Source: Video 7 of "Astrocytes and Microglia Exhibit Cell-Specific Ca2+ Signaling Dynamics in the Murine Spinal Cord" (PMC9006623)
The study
The authors record spontaneous calcium signals in astrocytes or microglia of adult mouse spinal cord, in acute slices and in living mice through a chronic window implanted after laminectomy, and analyse them with automatic event-detection software.

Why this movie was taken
It is an example of astroglia in dorsal white matter (WM), 7 days after window surgery, in a lightly anaesthetised mouse (isoflurane). Tamoxifen-induced, GFAP-promoter-driven Cre switches on the cytosolic calcium sensor GCaMP3 in astroglia (brighter when calcium rises). No stimulus is applied. Two-photon imaging, single panel. The colours are a display scale for one channel, apparently dark blue (low) through green to yellow-white (high); the paper gives no colour key. The printed clock runs from 00:00 to 04:21 min over 125 frames, about 2.1 s apart. Scale bar 20 µm.

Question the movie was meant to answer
Does astroglial calcium fluorescence change over time without stimulation, and if so where, when and over what area?

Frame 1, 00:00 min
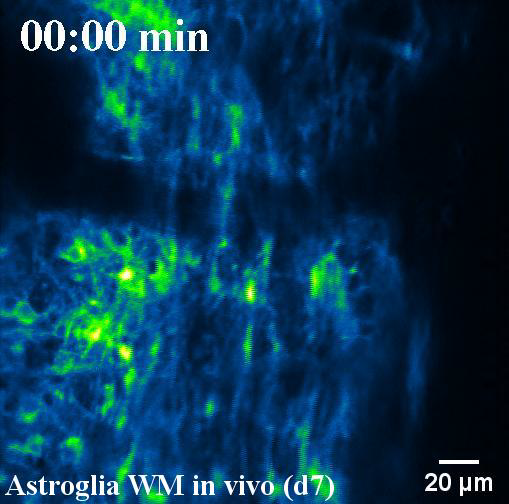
Astroglia in the dorsal white matter spread their processes among bundles of myelinated axons, where they buffer potassium, supply metabolites and contact blood vessels. At rest they keep cytosolic calcium low. In other work, transmitters such as noradrenaline or ATP trigger release from the endoplasmic reticulum, with calcium entry and mitochondria also contributing, and gap junctions or released ATP can pass the signal to neighbours. Here GCaMP3 reports cytosolic calcium in recombined astroglia, and the recording asks whether these cells signal without a stimulus, under light isoflurane, which is known to dampen astroglial calcium.

At the start, the cells form a dim meshwork. Many processes run in parallel, probably following the axon tracts, while one group is bushier, with fine processes radiating from compact bright centres several micrometres wide, probably cell bodies or thick branches. The dark band crossing the tissue is probably a surface vessel shading or displacing the astroglia, and small round gaps among the processes may hold unlabelled cells or vessels.

A few centres are much brighter than the rest, but one frame cannot separate raised calcium from more sensor or thicker cytoplasm; only later rises and falls can. Seven days after surgery, some cells may also be reactive, which this image cannot establish.

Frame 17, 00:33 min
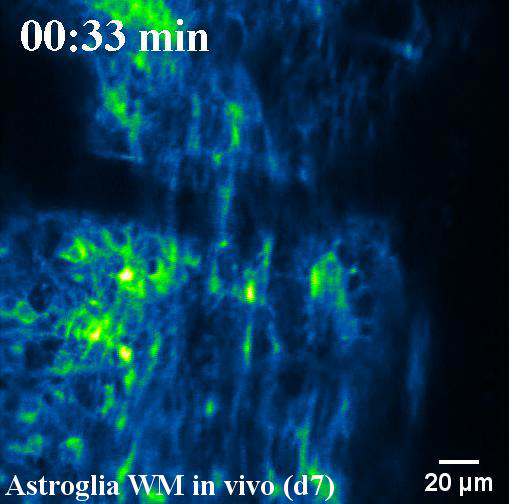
The astroglia stay quiet for this first half minute: no cell body, branch or patch of fine processes shows a calcium rise that stands out from the small variation between frames. The brightest centres in the bushy group, and the elongated spots among the parallel processes, keep nearly the same GCaMP3 signal throughout. Astroglial calcium transients in other work usually rise and fall within seconds to tens of seconds, so this steadiness suggests that the centres hold more sensor or thicker cytoplasm rather than being caught mid-transient. A steadily raised calcium level remains possible.

Parts of the faint meshwork among the tracts look slightly dimmer and sharper at the end, but the cord moves with breathing and heartbeat, and a small focus shift could explain this. The quiet probably reflects pumps and exchangers holding cytosolic calcium low, with little transmitter drive under isoflurane, and it provides a baseline for judging later events.

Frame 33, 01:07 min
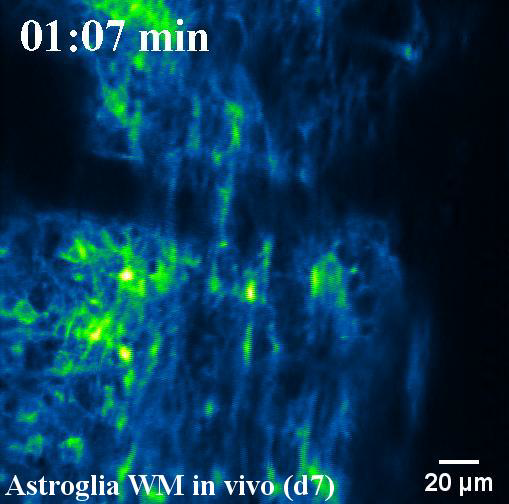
The astroglia remain at rest through this second half minute: no cell body, thick branch or field of fine processes shows a GCaMP3 rise that lasts or spreads. The bright centres of the bushy group and the elongated spots along the tracts have now held nearly the same signal for over a minute. This strengthens the view that they mark more sensor or thicker cytoplasm, since a typical astroglial transient would probably have decayed by now, though a sustained calcium elevation is still not excluded.

The processes beside the upper bright centre look slightly dimmer and ragged at the end, but the jagged edges point to tissue movement during the scan rather than a fall in calcium.

The silence is limited to events large enough to see. Brief, local calcium rises in thin processes could be missed, because GCaMP3 responds modestly to small changes. Release from internal stores is probably rare here, with isoflurane perhaps keeping noradrenergic drive low.

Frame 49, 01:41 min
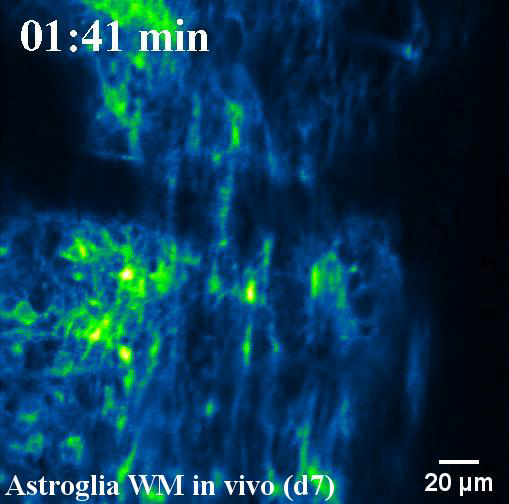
The bushy astroglia give their first sign of a spontaneous local calcium rise, and it is very small. A spot about 4 µm across, some 17 µm from the upper bright centre on the side away from the vessel band, brightens within about four seconds from 01:32, peaks about a third above its earlier brightness at 01:36 and is already fading at 01:41. Surrounding processes do not change with it, so a focus shift explains it poorly. A few seconds of store release or calcium entry in one fine branch would look like this, but a single small event is only a candidate. Percentages here and later come from display brightness, not calibrated calcium.

The rest of the network stays at rest: no cell body brightens and no wave crosses the field. The upper centre fades by a few percent and the link between the two brightest centres gains slightly, both so slowly that drift is likelier. Pumps and buffers probably hold the rise within the one branch. Gap junctions may couple these cells, but so small a signal would probably not carry through them.

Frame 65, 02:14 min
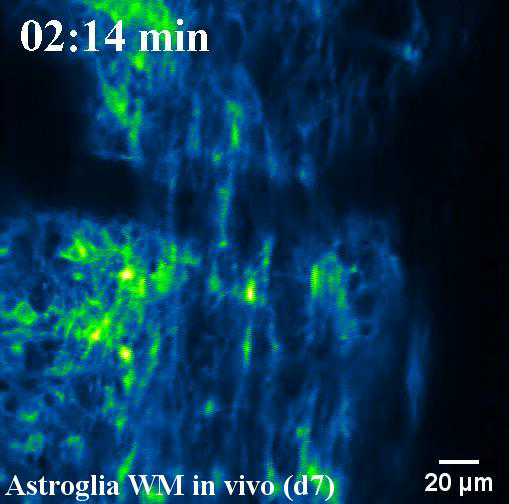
Two small territories beside the upper bright centre of the bushy group now raise their calcium, so these astroglia are not silent. The first, a fine spot about 12 µm from the centre on the side away from the vessel band, brightens from 01:43, stays some 25 to 30% above baseline from about 01:51 to 02:08 and has mostly faded by 02:14. The second is a patch of about 10 by 7 µm touching the centre on the side away from the tracts; it rises within about four seconds from 01:57, holds nearly 40% above baseline until 02:04 and is back to rest by 02:10. The centre's opposite flank does not change, so the scan has not simply shifted this bright structure sideways.

Following the small rise at 01:36, activity has appeared at three separate places around one centre within 35 seconds. They may be branches of one cell with excitable calcium stores or a shared local transmitter input, but no signal is seen travelling between them. The bright centres themselves do not transiently brighten and slowly lose up to about a tenth of their signal since the start, probably by focal drift. Such short rises confined to processes also argue against frequent, large signals from strongly reactive cells, though quieter cells could still be reactive.

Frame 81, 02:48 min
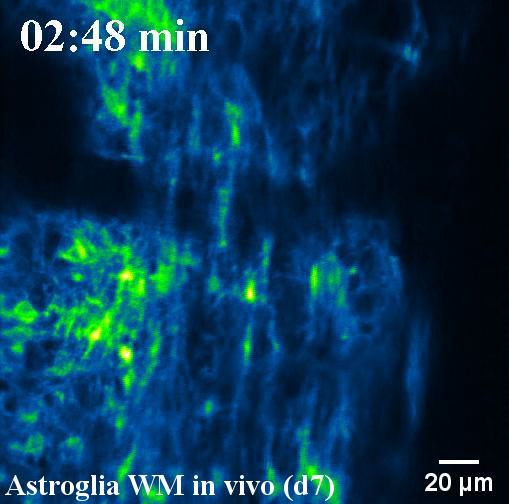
One fine branch of the bushy group now switches on a longer-lasting calcium signal. About 10 µm from the third bright centre, on its side toward the vessel band, a spot about 6 µm across jumps by roughly a third between 02:35 and 02:37, peaks nearly 50% above baseline at 02:40 and is still about a third up at 02:48. Its abrupt start suggests a release event in one compartment, and its persistence would need continued release, calcium entry or slow clearance; the movie cannot tell these apart. The neighbouring centre does not rise with it, so the signal stays in the branch.

The patches that signalled beside the upper centre are quiet again, and the astroglia along the tracts show no transient. Slower changes run in opposite directions: the upper centre is about a tenth dimmer than at the start while its link to the lower centre is brighter, and one bundle among the tracts fades while the tissue at the far edge of the field gains. This pattern fits a slow change in focal depth or tilt rather than falling calcium. Brief, local events separated by quiet fit weak drive under isoflurane; in dorsal horn astrocytes, process transients are several-fold rarer under anaesthesia than awake (PMC4853475), although those are grey matter cells.

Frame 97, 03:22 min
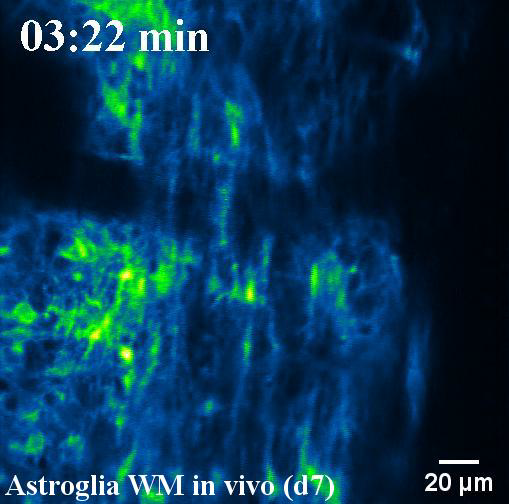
Calcium activity ends in one branch and begins in another. In the bushy group, the branch beside the third bright centre stays about 35 to 40% above baseline until about 03:03, then declines over some 15 to 20 seconds to near rest by 03:22. Its signal has thus lasted over 30 seconds, with a slow fall that pumps and exchangers clearing calcium would produce.

Among the axon tracts, short processes beside the brightest elongated spot stay steady to about 03:07, then brighten over eight or nine seconds. By 03:17 their junction is about 60% above baseline, and a thin extension and a small bead above it about 70 to 80%; part of this remains at 03:22. Some processes nearby fade by up to a tenth and the edges look combed by movement, so focus may contribute, but the adjacent spot changes by only about 2%. A gain this large, quick and confined favours a local calcium rise in fine branches, from store release or calcium entry.

The tract branch rises as the bushy one declines, more than 50 µm away, with no signal visible between them, so nothing shows that one triggers the other.

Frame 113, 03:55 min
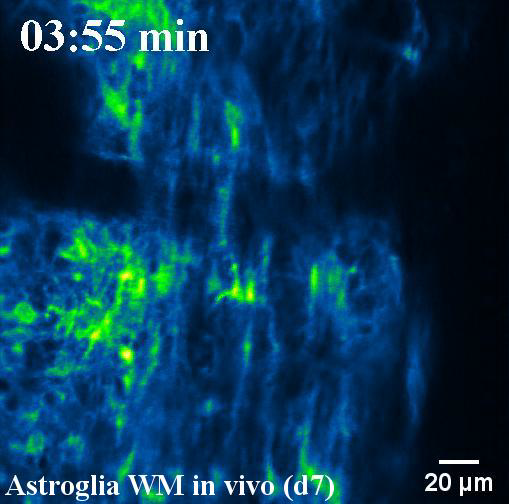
The astroglial branch among the axon tracts now fires its strongest calcium signal so far. After the rise at 03:17 it falls only partway, rises again to about 03:43, mainly in the bead and thin extension, and drops by 03:47. Then, between 03:49 and 03:51, within one two-second frame interval, the junction goes from about 25% to over 170% above its resting brightness, peaks at 03:53 and is already declining at 03:55. At the peak the curved branch, junction, extension and bead are all lit, over some 25 by 17 µm, with the brightest part about 10 µm across.

The adjacent elongated spot gains only slightly, probably light spilling over from the junction, and the processes across the vessel band and the bushy group's centres do not rise with it, so a focus shift cannot explain this. The later, larger rise after two smaller ones could mean that released calcium sensitised neighbouring stores until the whole branch joined, or that local transmitter or ATP input grew; neither is visible. The abrupt rise suits regenerative store release, with calcium entry as an alternative.

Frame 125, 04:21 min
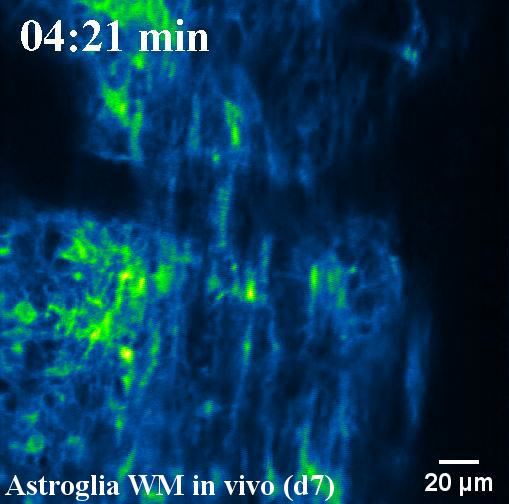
The astroglial branch among the axon tracts completes a second large calcium rise, while several small sites in the bushy group signal too. The tract branch declines to a trough at 04:00 to 04:02, climbs from 04:04, peaks at 04:10 at about three times its resting brightness, over some 30 by 18 µm, and is mostly down by 04:16, with only traces left in the junction and curved process at 04:21. Such rapid decay would need pumps returning calcium to the endoplasmic reticulum or out of the cell. Two large peaks about 17 seconds apart could reflect repeated store release through IP3 receptors, with calcium entry as an alternative.

In the bushy group, the branch beside the third bright centre signals again, to about 60% above baseline at 04:02. Within about four seconds of one another, three smaller spots up to 35 µm away also brighten, by roughly 20 to 40%; all four subside by about 04:10. The two weakest are less certain, because slight movement could contribute. These sites peak while the tract branch is only starting its second rise, and no signal crosses the space between. A shared input could time them together, but chance coincidence is possible. Unstimulated white matter astroglia therefore do signal under isoflurane, mainly in separate local compartments of their processes.

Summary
Astroglia of the dorsal white matter surround axons with processes, some parallel to the tracts and others in a bushy group. They usually keep cytosolic calcium low with pumps and exchangers; in other work, store release or calcium entry raises it briefly. Here GCaMP3 showed no clear transient for the first 90 seconds. Then small compartments of the bushy group, about 4 to 10 µm across, brightened by roughly a third to a half: one at 01:36, two beside the upper centre between 01:43 and 02:10, and one beside the third centre from 02:37 to about 03:20. From 03:09 a branch among the tracts signalled repeatedly, with modest rises near 03:17 and 03:43 and large ones at 03:53 and 04:10, the last about three times resting brightness over some 30 by 18 µm. Around 04:02 the branch near the third bushy centre signalled again, with three smaller spots. No wave joined these sites. Slow dimming of the bright centres is probably focal drift. Isoflurane may keep activity low, as it does in dorsal horn astrocytes (PMC4853475), but no awake comparison was made here.

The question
Yes. Astroglial fluorescence changed without stimulation, as brief, local rises in processes rather than in whole cells. The clearest was in one branch among the tracts, beside the brightest elongated spot: it began at 03:09, jumped between 03:49 and 03:51, peaked at 03:53 and 04:10, and had mostly ended by 04:16. In the bushy group, the branch beside the third bright centre rose at 02:37 and again near 04:02, and a patch of about 10 by 7 µm beside the upper centre rose from 01:57 to 02:08. Smaller spots at 01:36, from 01:43 and near 04:00 to 04:04 are less certain. Quick onset, return toward rest and steady neighbours support calcium over movement. The frames at 00:00 and 01:07 give the quiet baseline; 02:48 and 03:22 show the bushy branch on and then off; 03:55 and 04:21 show the tract branch active and recovered. Percentages come from display brightness. GCaMP3 detects weak, local events poorly (PMC5524333), so others may be missed, and one recording cannot give a typical rate.

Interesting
First, the tract branch gave four rises in about a minute, the last two much larger and 17 seconds apart. Early local release may sensitise neighbouring stores until the whole branch joins, or a local input may strengthen. I am confident of the sequence, but not of the mechanism. In other work, loss of IP3 receptor type 2 removes only part of spontaneous microdomain activity (PMC8216559), so faster volumetric imaging with and without it, and with calcium entry blocked, would test this.

Second, four bushy sites up to 35 µm apart brightened within about four seconds of one another near 04:02, just before the tract branch rose again. A shared neuromodulator or axonal input could time them; chance, or movement for the weakest, could too. Event timing across longer recordings, with a calcium-insensitive reference, would show whether such clusters exceed chance.

Third, the bright bushy centres lost about 15 to 25% of their signal over the movie and one bundle among the tracts about a third, while the link between two centres and the far edge of the tissue gained. Opposite changes point to slow drift in depth or tilt, though slow calcium changes or process movement cannot be excluded. Repeated z-stacks with a structural marker would separate them.

